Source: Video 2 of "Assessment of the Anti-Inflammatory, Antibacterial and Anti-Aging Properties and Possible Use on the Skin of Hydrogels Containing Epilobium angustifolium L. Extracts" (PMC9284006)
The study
The authors prepare hydrogels with dry plant extracts made using 70% ethanol, 70% isopropanol or water, and test their biological activity, including on cultured primary human dermal fibroblasts.

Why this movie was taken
It is one of a set of scratch assays (untreated control and three hydrogels). Fibroblasts grown for about 48 h were scratched with a 200 µl pipette tip, washed, then, in this movie, probably given 0.2% of the isopropanol-extract hydrogel (100 µg/ml extract). Single panel, greyscale optical microscopy of living cells; no fluorescent marker is described for this assay. The printed clock runs from 16:29:34 to 04:59:32 the next day, about 12.5 h. The methods state one image every 30 min, though the number of distinct frames suggests it may be more frequent. Scale bar 500 µm.

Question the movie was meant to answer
What do the fibroblasts and the scratched area do over about 12 h under this treatment?

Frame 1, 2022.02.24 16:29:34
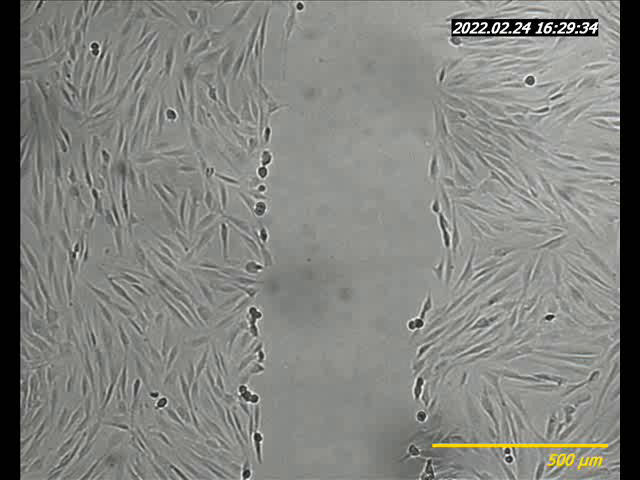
Primary human dermal fibroblasts, the skin cells that make and remodel collagen-rich matrix, are growing here as a near-confluent sheet in which neighbours align into swirling streams of parallel spindles. In such sheets, crowding and cell contact are known to restrain migration. A scratch removes that restraint on one side: edge cells typically extend actin-driven lamellipodia into the free space, grip the substrate through integrin adhesions and pull forward, mostly as loosely connected individuals rather than a cohesive epithelial front. Over about 12 h, migration should contribute more to closure than division. The movie asks how this response runs in the presence of a hydrogel, probably the isopropanol *Epilobium* extract, though without the control alongside it cannot isolate the extract's effect.

The culture is now freshly wounded and has barely begun to respond. The gap, roughly 430–480 µm wide over most of its length, is essentially free of cells, and its margins are nearly straight. Many edge cells lie along the cut or are rounded and compact, probably because the tip tore their adhesions; some may be dying, and contrast alone cannot tell. One cell on the upper left margin already holds thin, spiky processes out over the bare surface, either a first protrusion or a torn end that stayed attached. Behind them the fibroblasts remain spread and elongated, so the sheet looks healthy. The few round cells within it could be mitotic, loosely attached or dying.

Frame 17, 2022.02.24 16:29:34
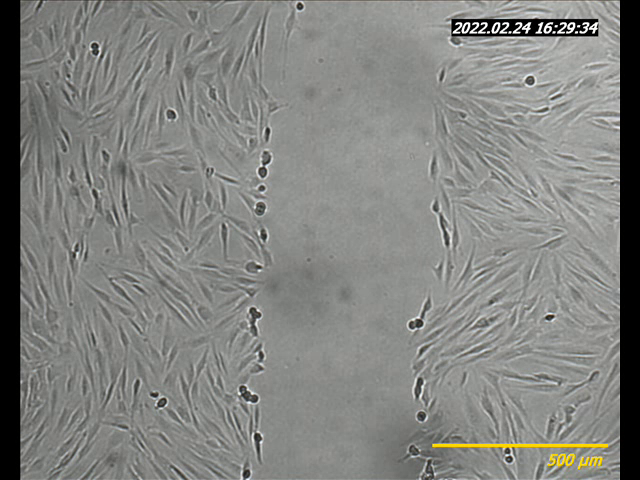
The fibroblasts have not visibly changed, and no biological time has passed: the clock still reads 16:29:34, and every edge cell, rounded cell and spindle keeps its position and shape. This is the same starting image held on screen, so the stillness says nothing about how long the fibroblasts take to begin migrating, nor about whether the treatment slows or speeds them. It serves only as the baseline, with a cell-free gap and a margin of many compact or rounded cells, against which protrusion, respreading or detachment can be judged once the clock advances.

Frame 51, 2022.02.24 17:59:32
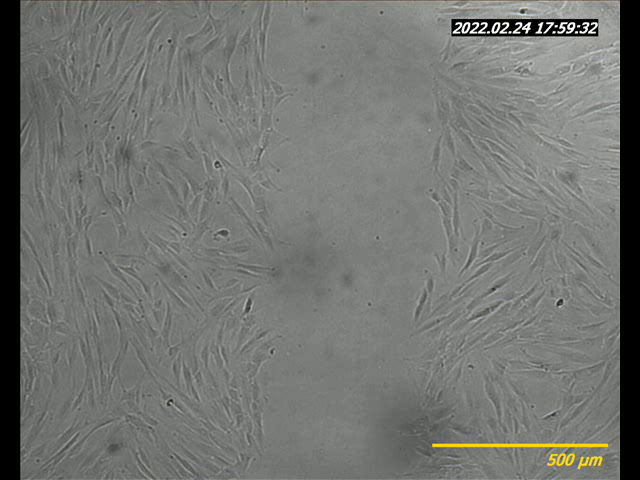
The wound-edge fibroblasts are restoring adhesion and starting to polarise, but the population has barely advanced. Most of the rounded cells lining the cut disappear within the first hour, and flattened spindles now occupy much of the margin. Some probably rebuilt integrin adhesions and respread, as one late compact cell on the upper left margin appears to do, while others may have detached, since individual fates cannot be followed across these intervals. The loss of contrast exaggerates the flattening.

Along that same margin, several cells now extend thin fans and points into the gap, consistent with actin-driven lamellipodia feeling for new adhesion sites. The opposite edge protrudes less, and the gap remains about as wide, so protrusion is preceding cell-body movement.

Within the sheet beside the wound, one rounded cell appears to become a touching pair that then starts flattening, probably a division. The sheet otherwise stays spread and aligned, with no sign of widespread toxicity.

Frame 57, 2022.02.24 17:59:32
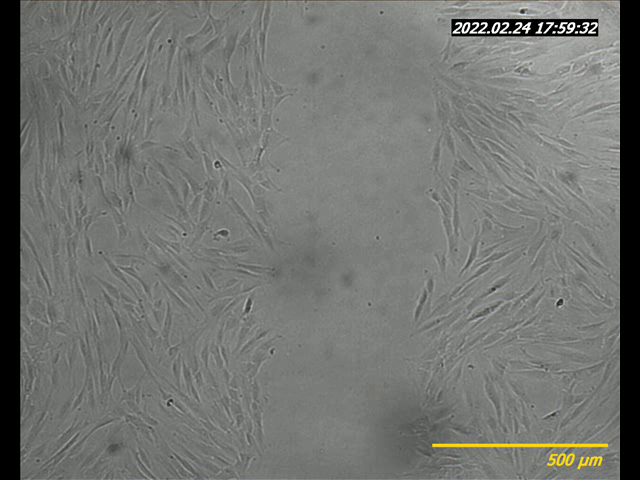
The fibroblasts have not visibly changed, because no biological time has passed: the clock still reads 17:59:32, and the edge cells, their protrusions and the compact cells all keep their shape and position. This is the 90-minute image held on screen, so the stillness does not mean that migration has paused or that the treatment is restraining it.

The held view does refine the account of the opposite edge. In its lower half, several fibroblasts already lie obliquely to the cut, with tapered tips and faint processes at the free margin, while cells higher up lie mostly along it. Cells already pointing into the space probably need less reorientation before crawling forward, so the local alignment of the sheet may help decide where the margin advances first. Whether those tips are new protrusions or simply the ends of cells left in that orientation cannot be told until the clock moves.

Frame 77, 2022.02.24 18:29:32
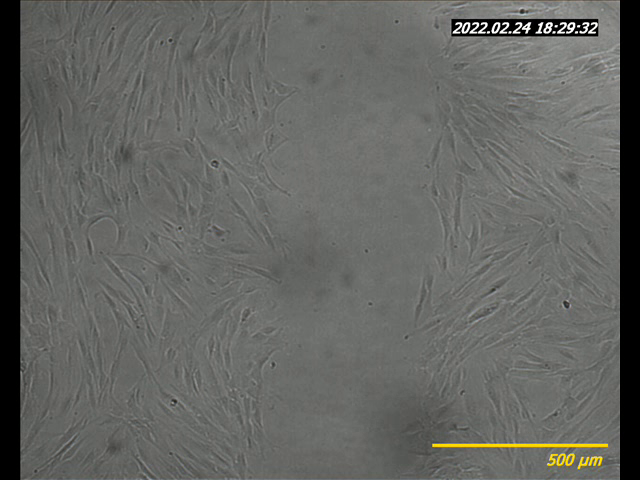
The wound-edge fibroblasts are moving from testing the substrate to gripping and pulling on it. On the left margin, two of the upper protrusions have lengthened into the gap by roughly 15–30 µm in half an hour, while another between them holds its position. They end in sharp points joined by smoothly concave edges, a shape that suggests contractile actin bundles strung between firm integrin adhesions. Most cell bodies stay near the original line, so the gap has barely narrowed.

Respreading also continues. The compact end of a cell on the opposite margin has slimmed into a spindle, and the probable daughter pair in the right-hand sheet has flattened until it can hardly be told from its neighbours, consistent with cells re-adhering after division. A lobed compact cell just behind the left margin is flattening too, though whether it divided is unclear. On the opposite side, the oblique cells lower down show little clear advance, so their alignment has not yet given them a visible lead.

Deep in the left sheet, a fibroblast now bows around a small cell-free space, probably because neighbours are pulling apart as they rearrange. The sheet remains otherwise spread and healthy-looking.

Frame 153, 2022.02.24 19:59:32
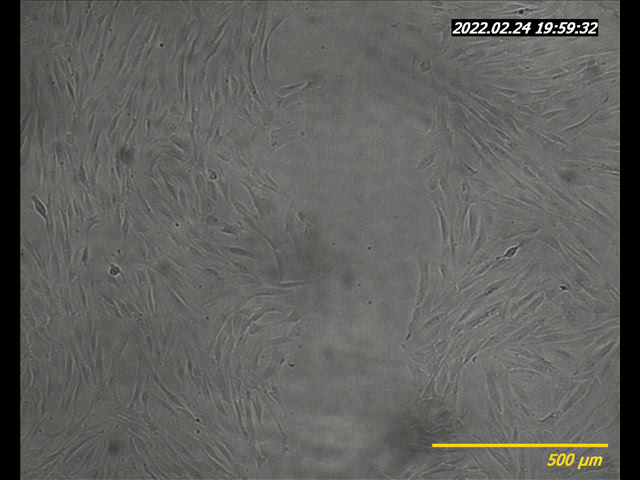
The left-margin fibroblasts are now crawling, with cell bodies following protrusions into the gap. Over 90 minutes, the upper points have been replaced by a spindle whose body lies beyond the original edge. In the middle, one cell has left the margin and stands alone in the gap. Farther down, elongated cells reach roughly 100–160 µm past the former margin, so the gap has narrowed to about 260 µm at its tightest point. Those leaders probably pull against new adhesions while myosin contraction brings the rear forward. They advance as separate, staggered cells, where the sheet's alignment already pointed into the space.

The opposite margin lags. One edge cell mainly stretches along the cut, while oblique neighbours make only small advances, so orientation alone does not explain who leads.

Within the left sheet the arched cell loses its bow after 18:59, but the space it framed stays open, so neighbours are still pulling apart there. Lower in that sheet a dark touching pair appears at 19:29 and has flattened by 19:59, probably a division. Three compact, refractile cells newly stand out by 19:59; mitotic rounding or temporary retraction could explain them. Most other cells remain spread.

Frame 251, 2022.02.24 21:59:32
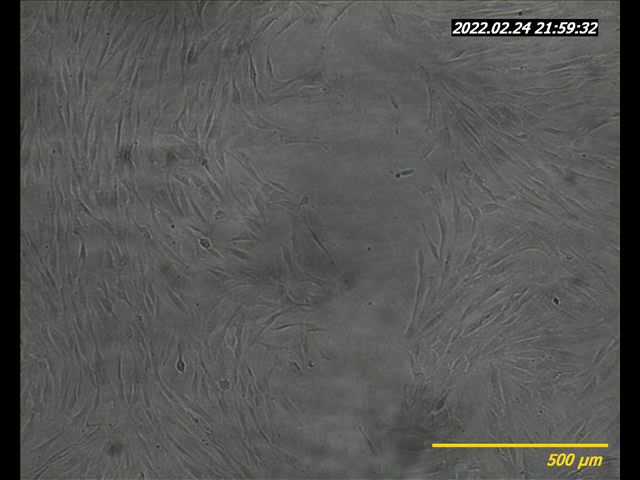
The fibroblasts are now filling the wound by individual crawling supplemented by division at both margins. On the left, several cells push thin tips farther in, by up to about 70 µm near the top. The mid-wound leaders gain little, so the narrowest gap is still roughly 240 µm.

The lagging right margin begins to contribute. One of its edge cells becomes a tight refractile pair by 20:29, and only 30 minutes later the apparent daughters have respread, with processes pointing into the gap. This probably reflects mitosis followed by rebuilding of integrin adhesions; one then looks compact again at the free edge. Higher up, a probable single cell leaves the margin and crawls about 130 µm in two hours. The long cell lying along the cut stays put.

Other pairs appear within both sheets and among the left leaders at 21:29, then flatten, and one of the compact cells seen earlier in the left sheet becomes two bodies by 20:29, so some rounding is probably mitotic. Continued proliferation argues against marked toxicity, though migration still accounts for most of the advance.

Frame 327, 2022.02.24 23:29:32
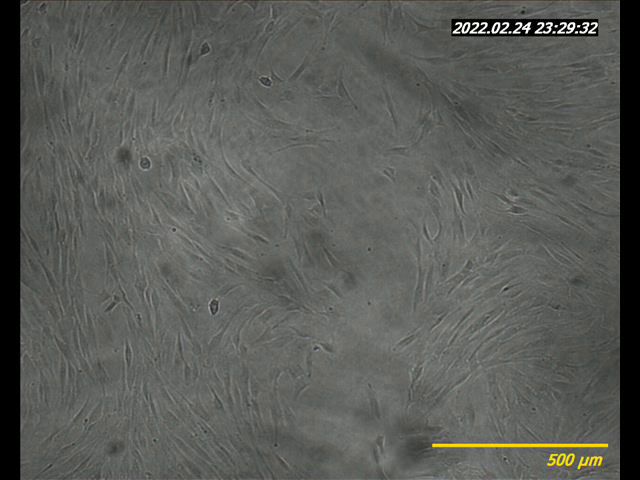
The fibroblasts are now colonising the gap as scattered individuals, while division continues behind them. In the upper wound, a small cell beyond the right margin has lengthened into a spindle of over 100 µm, and the compact cell at the free edge has respread into an angular shape slightly farther in. On the left, another pointed cell advances toward them, so cell-free ground there is now broken up. The mid-wound leaders again gain little; lower down, a tapered right-margin cell helps narrow the tightest gap to roughly 180 µm. Thus the lagging side now contributes through its oblique cells, while the long cell lying along the cut still makes little headway.

Two rounded cells in the left sheet each become a touching pair within 30 minutes and then flatten, strengthening the mitotic reading of rounding. Daughters probably rebuild adhesions as they respread. Four newly rounded cells on that side may be entering mitosis, though their outcome is not yet visible. I see no widespread detachment.

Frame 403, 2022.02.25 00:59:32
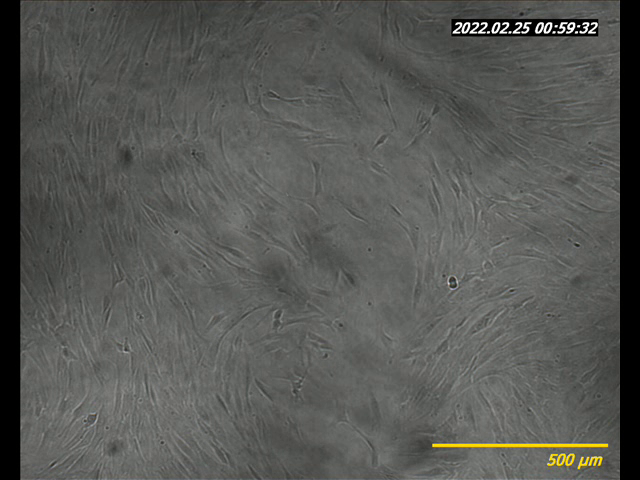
The fibroblasts are now linking the two margins with a loose scatter of cells, rather than closing a smooth front, and some colonisers are dividing inside the gap. In the upper-middle wound, compact or angular cells have given way to slender spindles lying obliquely across the space, leaving only about 80–100 µm between some from opposite sides. Such lengthening fits cells that have built adhesions and polarised along a migration axis, though 30-minute gaps leave their exact origins uncertain. The lower-middle wound remains a cell-poor strip about 150 µm wide.

Division adds cells behind the front and at it. Of the four previously rounded cells, the one at the upper left margin becomes two bodies by 23:59, two others probably do the same, one of them as slender bodies lying end to end, and the fourth flattens with its outcome missed. Among the left leaders, well beyond the original margin, a cell is compact at 23:59, a touching pair at 00:29 and two parallel spindles by 00:59. A touching pair on the upper right margin likewise flattens into spindles by 00:29, and a refractile doublet on the right by 00:59 is probably completing cytokinesis. This brief, scattered rounding followed by respreading argues against widespread death.

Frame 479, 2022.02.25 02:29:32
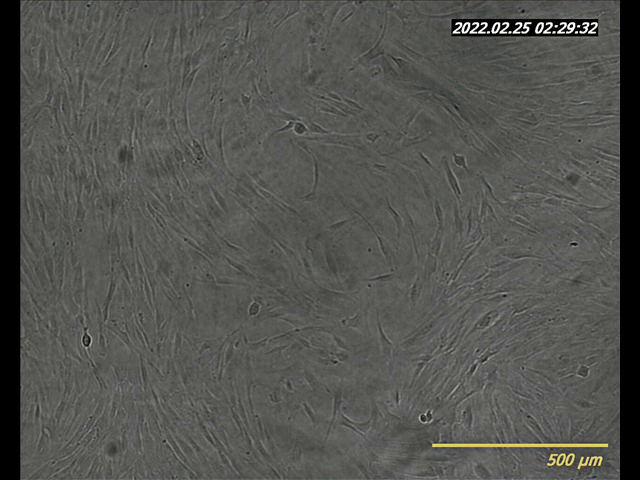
The fibroblasts are breaking the last open strip into patches, bridging it with individual cells while division adds more both behind them and within the gap. In the mid-wound, slender spindles now lie between the margins, some almost across the gap, leaving only about 50 µm between opposing cells at the tightest point. Cell-poor patches over 100 µm wide remain above and below. One upright spindle in the upper wound barely moves, so some early arrivals may be anchored or probing rather than crawling, while another that had stood near the right side no longer holds its place by 01:59.

A coloniser in the upper wound, far from either original margin, is round at 01:29, two bodies at 01:59 and a pair of slender spindles by 02:29. In the left sheet, another cell is round at 01:29, an unequal-looking pair at 01:59, and no longer distinguishable from flattened neighbours by 02:29. Both fit cytokinesis followed by rapid integrin-based respreading. A doublet near the left edge also flattens within 30 minutes, as the earlier right-hand doublet had begun to do by 01:29. A new doublet at the lower right margin and several compact cells elsewhere suggest that cycling continues, though not every compact cell need be mitotic.

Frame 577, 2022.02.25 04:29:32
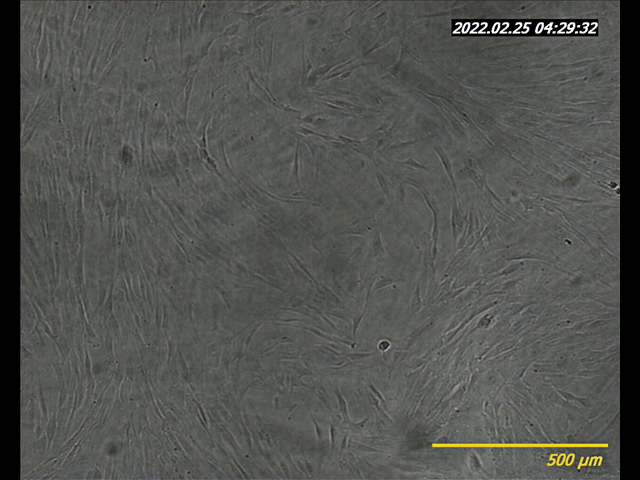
The fibroblasts are now consolidating their hold on the gap: division contributes more visibly than forward crawling. In the mid-wound, spindles mostly change shape in place. One broadens from a thin arc into a faint, angular cell, suggesting repolarisation and spreading rather than net advance. Lower down, left-side cells nearly meet the right margin, but a mid-wound patch about 120 µm wide is still cell-poor, so closure is incomplete.

Three refractile pairs appear on the right by 02:59 and flatten within 30 minutes. The one nearest the wound becomes two spindles lined up along the local cell axis, so neighbours or residual adhesions probably guide respreading. A compact cell in the left sheet likewise pairs by 03:29, then elongates, and another on the right is compact at 03:29, paired at 03:59 and flat by 04:29.

Rounding also continues inside the gap. One coloniser in the upper wound, round at 02:29, looks like two bodies at 02:59; another there is round from 03:29 to 03:59 and gone by 04:29 with no pair seen. By 04:29 a slender cell in the lower gap seems to have rounded up, perhaps for mitosis, with its outcome unseen. There is still no widespread detachment.

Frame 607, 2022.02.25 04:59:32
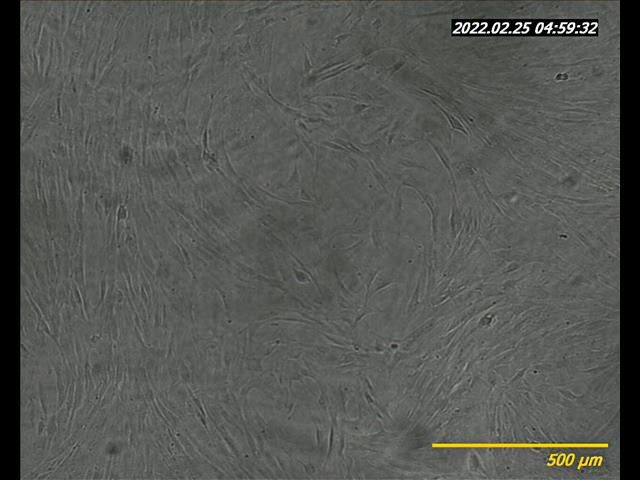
The fibroblasts end the recording still bridging the gap, with cell rounding and probable division outpacing any visible advance. In the mid-wound, one spindle now has a thickened, angular body with tapered ends, so it may be retracting or beginning to round for mitosis. Opposing cells gain little, and a cell-poor patch about 120 µm across persists.

Division probably continues in the sheets: a refractile doublet stands out on the upper right, consistent with cytokinesis, while the pair at the far right edge has flattened or left view. A compact cell also appears in the left sheet, its fate unseen.

The rounded cell in the lower gap is gone. A smaller, dark refractile body lies about 30 µm away, and a second, fainter one about 40 µm from it, on the other side of where the cell stood. They could be daughters that have already separated, or remnants of a loosely attached or dying cell, so the mitotic reading stays open.

Over 12.5 h, individual crawling and probable division largely repopulate the wound without widespread detachment, but only the control can show whether the extract changed the pace.

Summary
Dermal fibroblasts repopulate a scratch mainly by crawling as loosely connected individuals. In such cells, actin-driven protrusions typically find new integrin adhesion sites, and myosin contraction then brings the body forward. At 16:29 the gap was about 430–480 µm wide and lined by many compact or rounded cells. By 17:59 most rounded cells had gone, through respreading or detachment, and left-margin cells were extending points into the space. Cell bodies followed by 19:59, narrowing the tightest point to about 260 µm, while the opposite side lagged. From 20:29 that side contributed a probable daughter pair and a crawling cell. Rounding, pairing and respreading recurred in both sheets and, from about midnight, among colonisers inside the gap, so division probably added cells both behind and among the migrants. By 00:59 spindles were scattered between the margins and the widest open patch was about 155 µm across; by 02:29 opposing cells lay about 50 µm apart at the tightest point. Infill then continued more slowly, and at 04:59 a mid-wound patch about 120 µm across remained cell-poor.

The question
Under this probable isopropanol-extract treatment, fibroblasts respread, polarise and largely repopulate the scratch within 12.5 h, without complete closure or widespread detachment. The 16:29 and 17:59 frames show the wound and first protrusions; 21:59 shows uneven advance; 00:59 and 04:59 show individual cells bridging the space around a remaining cell-poor patch. The movie therefore answers clearly what the cells broadly do, but only partly how completely they close the wound, because fading contrast hides thin cells and blurs the margins. It cannot show whether the extract speeds, slows or leaves repair unchanged. Three companion movies, filmed on other days and also without a visible treatment label, show the same scattered crossing and likewise leave cell-poor patches after about 12 h; their different starting gaps and single fields do not allow a ranking.

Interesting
First, the left margin led for hours while a long right-edge cell lying along the cut barely advanced. Local alignment, edge damage or leftover matrix could set which cells lead. The asymmetry is clear but its cause is uncertain, since oblique cells on the right also lagged. Scratching aligned sheets at set angles, with damage stained, would separate these causes.

Second, rounded cells became pairs and flattened, often within 30 minutes, in both sheets, at the margins and within the gap. Division is likely for many, but whether wounding promotes it is unknown. Nuclear and cell-cycle reporters, with mitotic counts by distance from the wound, would test its rate and contribution. Mitomycin C is a less clean test, because in human dermal fibroblasts it was reported to slow wound-edge migration as well (PMC7529912).

Third, the gap filled fastest between about 20:00 and 01:00 and roughly half as fast afterwards, with one patch hardly shrinking. Contacts between opposing cells, stronger adhesion or fading chemical cues could restrain colonisers, or the gap may simply be nearing the density of the sheet. My confidence is moderate at best, as poor contrast may hide thin cells. Tracking labelled cells before and after contact, with medium renewal in some wells, would distinguish these.

